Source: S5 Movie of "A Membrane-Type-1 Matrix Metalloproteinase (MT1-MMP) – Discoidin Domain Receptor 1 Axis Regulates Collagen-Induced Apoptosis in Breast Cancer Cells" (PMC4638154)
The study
The authors embed human breast carcinoma MCF-7 cells, a poorly invasive line, in three-dimensional gels of rat tail type I collagen (2 mg/ml). They study how the cells respond to this surrounding matrix in gene expression, shape and survival, and use drugs to test which signalling pathways are involved.

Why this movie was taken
It is the vehicle control (DMSO) for a companion movie of cells treated with PP2, an inhibitor of Src family kinases. Single panel, transmitted light, differential interference contrast (DIC), 20x objective; no fluorescent marker, so grey levels do not report any molecule. The cells are suspended within the gel, so many lie out of focus. Kept at 37°C and 5% CO2. The caption states one image every 10 min for 16 h; the file holds about 173 distinct frames, more than this would give, so the exact time per frame is unsure. No clock or scale bar is visible in the first and last frames; black side bands are padding.

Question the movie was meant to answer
How do the shape, surface and position of vehicle-treated cells inside a collagen gel change, if at all, over the hours filmed?

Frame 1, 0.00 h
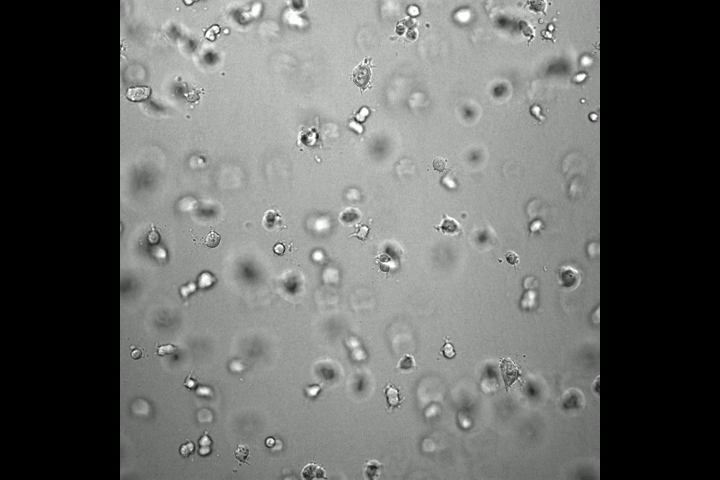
MCF-7 cells, a luminal breast carcinoma line that normally holds together through E-cadherin junctions, sit here as single cells, pairs and small groups inside a gel of type I collagen. In life a basement membrane would separate such epithelium from this stromal protein. In other work, epithelial cells sense fibrillar collagen through α2β1 integrin and the discoidin domain receptors, which can signal through Src family kinases to actin, adhesion turnover and survival pathways. These cells received only DMSO, so Src activity should be intact, and their behaviour is the baseline for judging PP2.

The cells are already unequal in their engagement with the matrix. Many are rounded, as expected of a weakly invasive line without a flat substrate, but several in focus carry short spikes around their edge, and a few are drawn out to a tapered end, probably where actin-based protrusions grip fibrils. One cell near the edge of the field is smooth and oblong, without spikes. Small vesicle-like bodies lie beside some cells, often on one side; they could be shed blebs, tips of protrusions seen in section, or debris from dying cells. A single frame cannot separate these, and brightness in out-of-focus cells does not report death.

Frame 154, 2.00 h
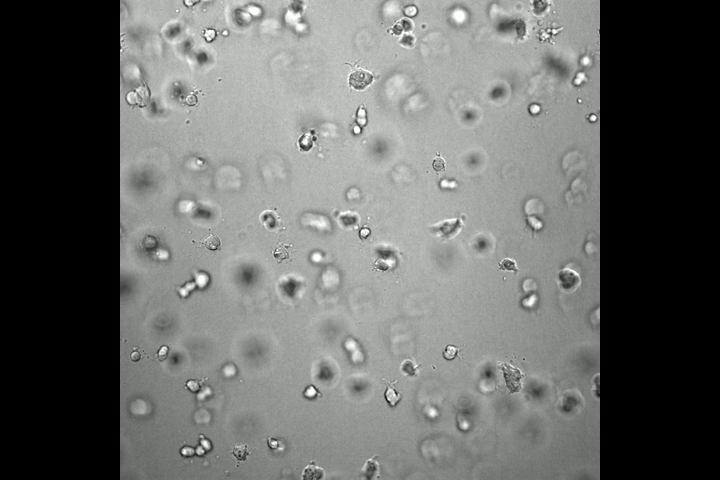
The MCF-7 cells are probing the collagen, repeatedly extending and withdrawing protrusions while most bodies stay within about one cell diameter of where they began. One spiky cell right of centre draws out, shortens again, then ends as a wedge with a single tapered point. The large cell near the top loses its elongated outline, rounds up, and now sends longer processes from one side. Probably actin polymerization pushes these processes along fibrils, and actomyosin contraction pulls them back when adhesions release, so traction is rarely sustained in one direction.

Engagement is reversible and unsynchronized: one smooth, round cell near the centre becomes drawn out and spiky, while a spiky neighbour rounds up. The smooth oblong cell noted earlier was not inert; it forms a transient tail and is now lobed, by blebbing, reshaping or division, which I cannot separate here. Beside one cell, a thin process now reaches toward the small bodies, suggesting that some mark protrusions rather than debris.

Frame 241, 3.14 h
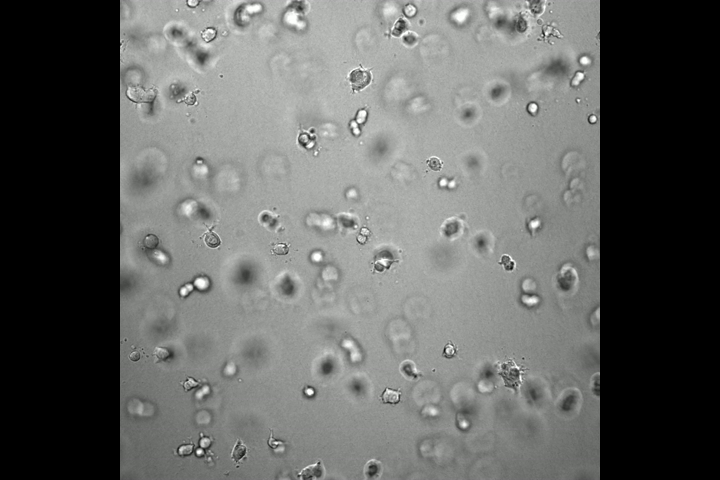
The MCF-7 cells keep cycling between protrusion and collapse, and some complete a cycle within about an hour. A compact cell in the lower half lengthens into a spindle with a thin process, holds that shape briefly, then shortens into a small sphere almost where it began. Probably its collagen contacts fail under actomyosin tension before the rear can release, so it gains no ground. The wedge-shaped cell right of centre also loses its taper, so its apparent polarity was temporary.

Direction is unstable too: one cell left of centre replaces its sideways processes with others about a quarter-turn away, rebuilt as a fork, a single spike and a fork again between about 2.5 and 3.14 h. The large upper cell withdraws its one-sided processes by 2.3 h, puts out new ones on its flanks and ends with short spikes, while the large spiky cell lower right now radiates spikes all round.

Near the centre, one small rounded cell becomes two similar, touching bodies. Division is possible, but without visible chromosomes, blebbing or a neighbour entering focus remains possible. At the lower left, a bright pair rearranges into two smooth spheres, and small vesicles now lie beside them; shedding or material coming into focus could explain these.

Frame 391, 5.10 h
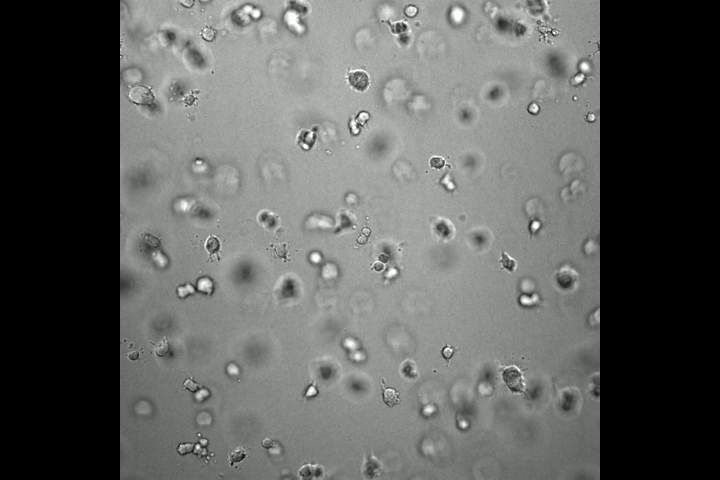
The MCF-7 cells still explore without settling on a direction, but two groups now look as if they are dying. Near the upper right corner, a cell already beaded with vesicles stretches out a long curved process until about 4.4 h, retracts it within about half an hour, and by 5.1 h has crumbled into a cluster of small bodies. At the lower left, two smooth spheres shrink to about half their former outline between roughly 4 and 5.1 h as vesicles gather beside them. Shrinkage and fragmentation fit apoptosis, though nothing here reports caspases. In other work, MCF-7 cells fully embedded in collagen I undergo apoptosis with membrane blebbing, through the collagen receptor DDR1 and the pro-apoptotic protein BIK (PMC8727774).

Elsewhere one cell reverses its axis. The cell left of centre loses its forked process by about 3.45 h, tries sideways processes again until 4.1 h, stays nearly smooth and round for about half an hour, then sends processes from the opposite side. Probably rounding clears the old adhesions, letting actin assembly restart wherever collagen grip next holds.

Rounding can therefore be a pause rather than a loss of viability: the collapsed sphere in the lower half lengthens again into a pointed wedge. The large lower-right cell loses most of its radial spikes and becomes a compact oval. The lobed cell at the left edge, still two-lobed at 4.8 h, is now a single ovoid, which favours reshaping over division, although overlapping cells could look the same.

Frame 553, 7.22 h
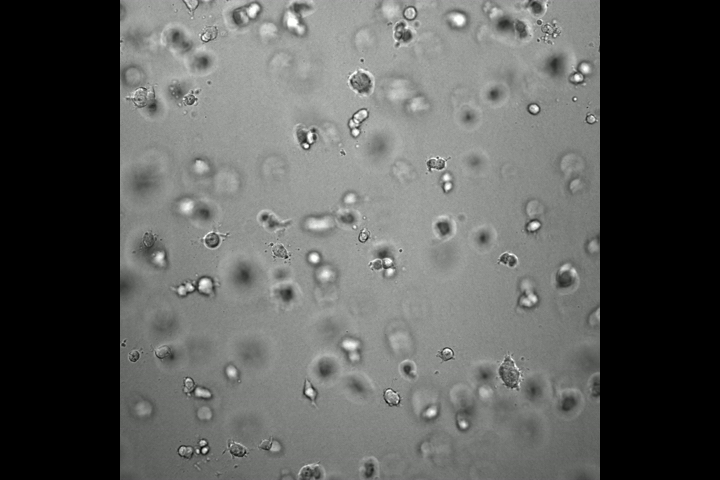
The MCF-7 cells now show more clearly a second way of deforming: broad, rounded lobes that come and go alongside the thin spikes. The lower-central cell withdraws its long process, swells into two and then three lobes by about 6.1 h, briefly sends out a sideways process, and ends as a compact oval. Probably cortical actomyosin contraction pushes these lobes outward; their merging back argues against division here. The small central pair also becomes one body at 5.6 h, parts again and is one spiky body by about 6.8 h, so reshaping fits better than division, although one partner could have left focus.

Protrusion still restarts in new directions. The left-of-centre cell stretches toward its new processes and tapers into one by about 5.8 h, then recoils into a round body by 6.2 h and regrows processes sideways; its grip was probably strong enough to deform the body but not to hold it. The lower-half wedge shortens repeatedly, then becomes a spindle tapered at both ends along a changed axis. The large lower-right cell re-elongates with spikes along its edge. Bodies stay near their starting places, so shape change still yields little net migration.

The shrunken lower-left spheres end as smaller smooth spheres beside scattered debris, without regrowing processes, which further supports death there.

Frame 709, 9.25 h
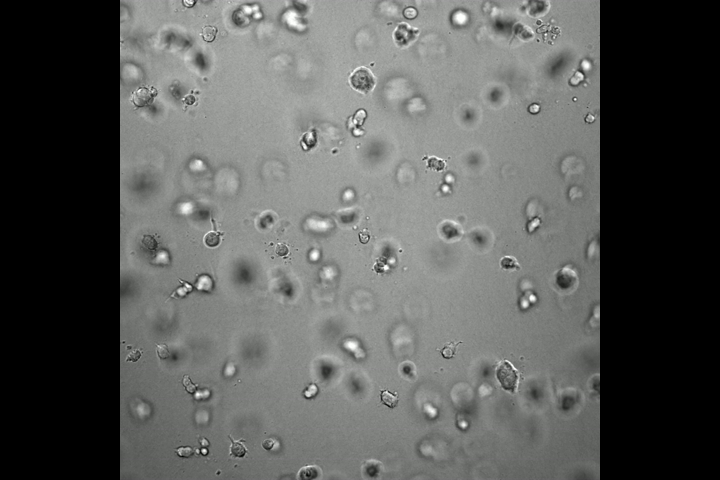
The MCF-7 cells keep remodelling almost in place, but one now separates protrusion from body movement clearly. The left-of-centre cell loses its sideways processes by about 7.6 h and builds a long one a quarter-turn away, which is longest at about 9.2 h, with a shorter one beside it, while its body stays round and nearly stationary. Probably actin assembly extends the process along collagen, but adhesion or contractile force is too weak to haul the body after it.

Neighbours can meet this way. Near the bottom, a bristly cell and the small cell beside it extend thin processes that appear to touch at 7.4 h; the small cell tapers toward its neighbour until 8.2 h, then rounds up within about ten minutes without closing the gap.

Elsewhere the cycle continues. The lower-half spindle collapses by 7.4 h and stays compact and lobed, its longest pause so far. Right of centre in the lower half, a small cell becomes nearly smooth by 8.6 h, then regrows long processes. The lower-central oval becomes angular with spikes at its corners, and the large lower-right cell loses many of its spikes. Near the left edge, a smooth round cell turns rough and granular from about 8.2 h, yet keeps changing outline, which suggests active blebbing rather than completed death.

Near the upper right corner, the fragmented cell persists as a cluster of vesicles without recovering an intact outline, as expected after apoptosis.

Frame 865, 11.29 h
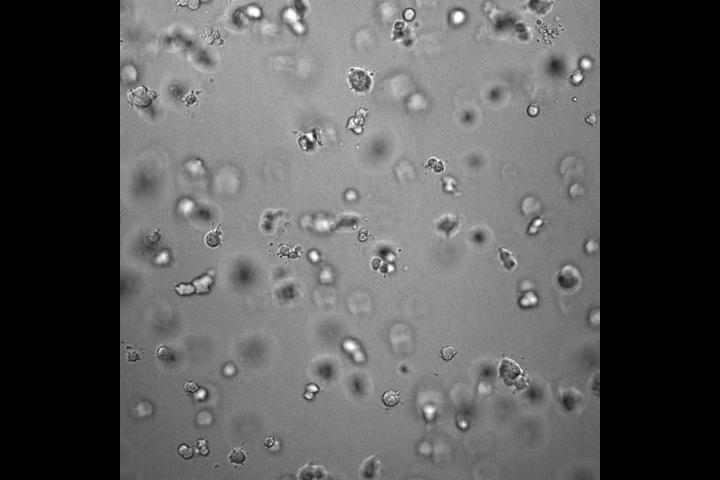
The MCF-7 cells continue to withdraw and rebuild protrusions, but rounded lobes now dominate in several. The left-of-centre cell loses its long process by about 10.2 h without moving, then regrows short ones on the same side; that extension, too, generated no useful traction.

The clearest candidate for division lies near the top. A cell that had stayed spherical shows bar-like structures inside at about 9.2 h, pinches into two equal halves at 9.7 h, and is one smooth outline again by 10.0 h. Failed cytokinesis would fit, but transient cortical contraction or one half turning behind the other remains possible. In the lower half, the collapsed spindle separates into two rounded, touching bodies from about 9.5 h. The large lower-right cell becomes deeply lobed, and a round cell near the centre becomes two-lobed after drawing out. Contractile reshaping probably contributes, but division or parting cells remain possible. Small bodies near the latter cell stay put as it reshapes, so some are probably detached material.

Neighbours also interact: a thin process briefly bridges two cells around 9.5-10.0 h, while the left-side spindle shortens against its neighbour and they remain touching, perhaps through E-cadherin. Toward the upper left, two cells turn into clustered spheres, the once oblong one at the left edge from about 9.8 h and another nearer the top from 11 h; whether this is reversible lobing, cells parting or apoptosis is not yet clear.

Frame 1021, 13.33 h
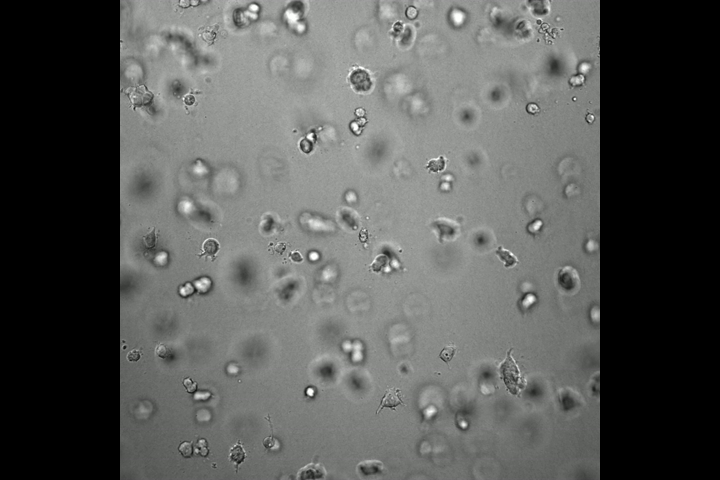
The MCF-7 cells re-extend after the lobed phase, still without a lasting direction. The large lower-right cell's lobes nearly merge by about 12 h, bulge again, and one rounded lobe stays on its side as the rest draws out into a tapered spindle; one cell thus shows an actin-type process and a lobe together. Ordinary blebs usually last only minutes, so an hour-long lobe suggests a stabilized bleb or a small attached cell. The lower-half pair of bodies collapses into a single sphere at about 12.9 h after some three hours apart, so such splitting can reverse, unless one body turned behind the other.

The lower-central cell stays compact until about 12.8 h, then spreads into a triangle with long spikes, probably as actin protrusions grip collagen at several corners. The left-of-centre cell moves its processes round its edge, becomes smooth at 12.5 h, then regrows processes on its opposite side. Near the bottom, a small cell lengthens a thin process beyond its own body length while the body stays put, another extension without effective traction.

The two-lobed cell near the centre separates into two bodies between 11.5 and 12 h. Both keep sprouting processes, which argues against fragmentation and leaves division or parting neighbours possible. The upper-left clusters stay multi-lobed, the one nearer the top with a granular rim, so neither has recovered a single outline. The fragmented upper-right cell shows no recovery.

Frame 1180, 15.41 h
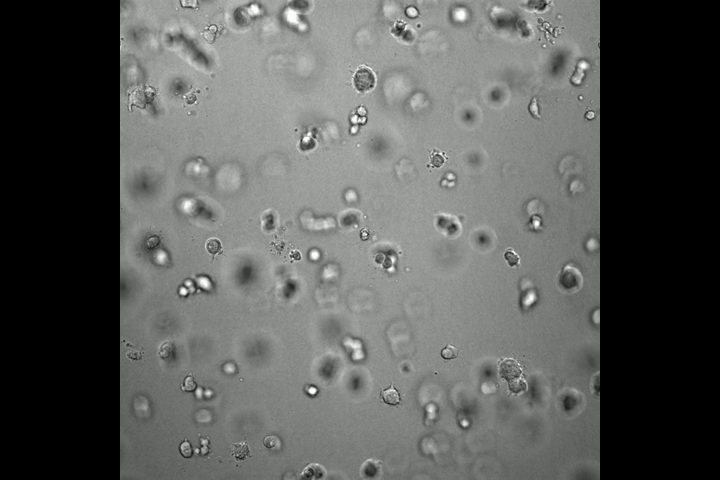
The MCF-7 cells swing back towards compact shapes, though without synchrony. The lower-central cell drops its triangular spread and is round by about 13.9 h, then regrows only short spikes. The bottom cell's long process persists until about 14.6 h and is gone by 14.9 h with its body unmoved, so even hours of extension produced no hauling. By contrast, a small cell toward the upper right, round since about 1.3 h, grows a short process from 13.6 h and draws out into a spindle. Some twelve hours of rounding was therefore neither death nor a permanent loss of shape change.

The large lower-right cell stays tapered until about 15.06 h while keeping a rounded lobe at its lower end; as the taper withdraws, that lobe stands out by 15.41 h as a second, smaller, touching body. Late cytokinesis, a small attached cell or strong cortical contraction could all produce this. The cell right of centre also becomes two-lobed from about 15 h.

The granular rim of the upper-left cell resolves into smooth clustered spheres, which fits either persistent lobing or slow fragmentation. The left-edge cell stays granular but still changes outline at every step, so blebbing in a living or slowly dying cell fits better than completed apoptosis. The small cell left of centre briefly loses its clear outline, through reshaping or focus. By contrast, the upper-right fragments only shift slightly, suggesting that survival in collagen varies between cells even without PP2.

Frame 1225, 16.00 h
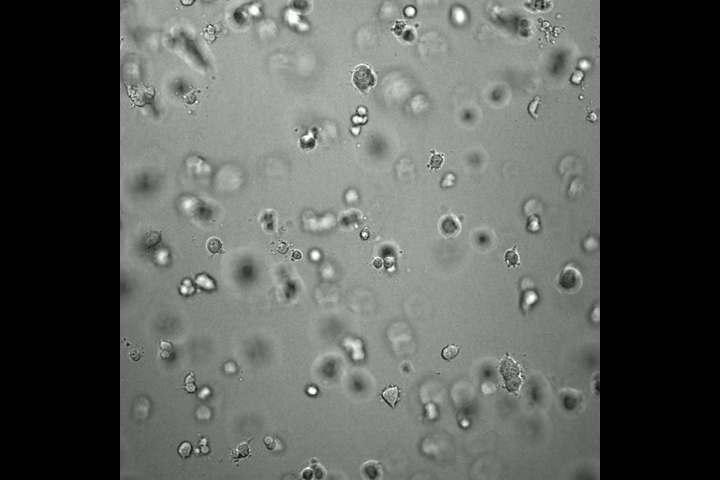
The MCF-7 cells finish as they began, rebuilding protrusions almost in place. The lower-central cell spreads again from a short-spiked round body into a pointed triangle by 15.9 h, and the bristly cell near the bottom draws out angular processes. The large upper cell tapers at its lower end, while a smooth cell at the right edge becomes spiky. Probably actin assembly renews grip on collagen at new points, still without hauling the bodies forward.

The large lower-right cell's two bodies stay joined but distinct: they press together at 15.6 h, round apart at 15.7 h, and end as a spiky figure of eight. Division, an attached neighbour and a stable contractile lobe therefore remain open. The two lobes of the cell right of centre, by contrast, merge into one round body by 15.9 h. Two small cells on the lower left are two-lobed at the end, the small cell near the bottom bulges into lobes within about ten minutes, and the smaller of the touching pair on the left has become a rosette of spheres.

The small cell left of centre regains a rounded outline, which favours reshaping or focus over death. The upper-right fragments and the shrunken lower-left spheres stay unrecovered. Over these 16 hours, vehicle-treated cells show persistent, mostly reversible shape change with little net migration.

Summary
MCF-7 cells in collagen I lack the basement membrane that normally separates breast epithelium from stromal collagen. In other work, integrin α2β1 and discoidin domain receptors sense such collagen, partly through Src, and full embedding drives some MCF-7 cells into BIK-dependent apoptosis (PMC8727774). Here, cells repeatedly extended and withdrew protrusions, probably as actin assembly pushed them out and actomyosin contraction or adhesion loss drew them back.

At 0 h, round, tapered and spiky cells already coexisted. By 3 h some had completed a cycle of lengthening and rounding within about an hour. Between about 4 and 5 h, an upper-right cell crumbled into vesicles and a lower-left pair shrank to about half its outline; neither recovered, probably through apoptosis. From 5 to 9 h, other cells rebuilt processes in new directions. From about 9.5 h several became lobed or two-bodied. By 13.33 h others spread or tapered, and some re-extended by 16 h. The cycles were unsynchronized, and bodies stayed near their starting places. One cell stayed round for about 12 h, then drew out into a spindle.

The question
The movie largely answers it. Vehicle-treated cells keep changing shape and surface, exchanging smooth, spiky and lobed states, and nine in-focus cells ended within about a third of a cell diameter of where they began. The lower-central cell is a bristly oval at 0 h, angular at 3.14 h, triangular with long spikes at 13.33 h, and a compact triangle at 16 h, all in nearly the same place. The left-of-centre cell bears a long process at 9.25 h, short processes on the opposite side at 13.33 h, and is nearly round at 16 h. Images are evenly spaced and fit the stated ten minutes, so ordinary blebs, which usually last only minutes, are undersampled; axial movement is unseen. In the companion PP2 movie, examined cells also kept extending and retracting processes in place to the end, so this cycling is not simply abolished by PP2. Differences in rate cannot be judged from two single fields.

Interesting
1. Long processes fail to move the body: left of centre at 9.25 h, and near the bottom from 11.1 to 14.6 h. Weak adhesion, low traction or gel confinement could explain this. I am confident of the uncoupling, not its cause. Imaging actin and paxillin with collagen reflection and traction measurements would test it.

2. Cells combine spikes with long-lived lobes, and many apparent splits reverse. The large lower-right cell keeps a rounded lobe through its tapered phase at 13.33 h and is still two-bodied at 16 h; a lower-half cell is two-bodied from about 9.5 to 12.8 h, then one sphere. Stable blebs, small attached cells or turning out of view could explain this; I am moderately sure lobing is contractile. Membrane and actin reporters, with ROCK or Arp2/3 inhibition, would test it.

3. Few plausible divisions appear, while deaths do. A spherical cell near the top pinches into equal halves at 9.7 h but is one body by 10.0 h, possibly failed cytokinesis. A cell near the centre separates by about 12 h and remains two small bodies at 16 h, though parting neighbours could explain it. Collagen may slow cycling and favour death in some cells; confidence is low. Fluorescent histone, a cell-cycle reporter and a caspase sensor would distinguish these.

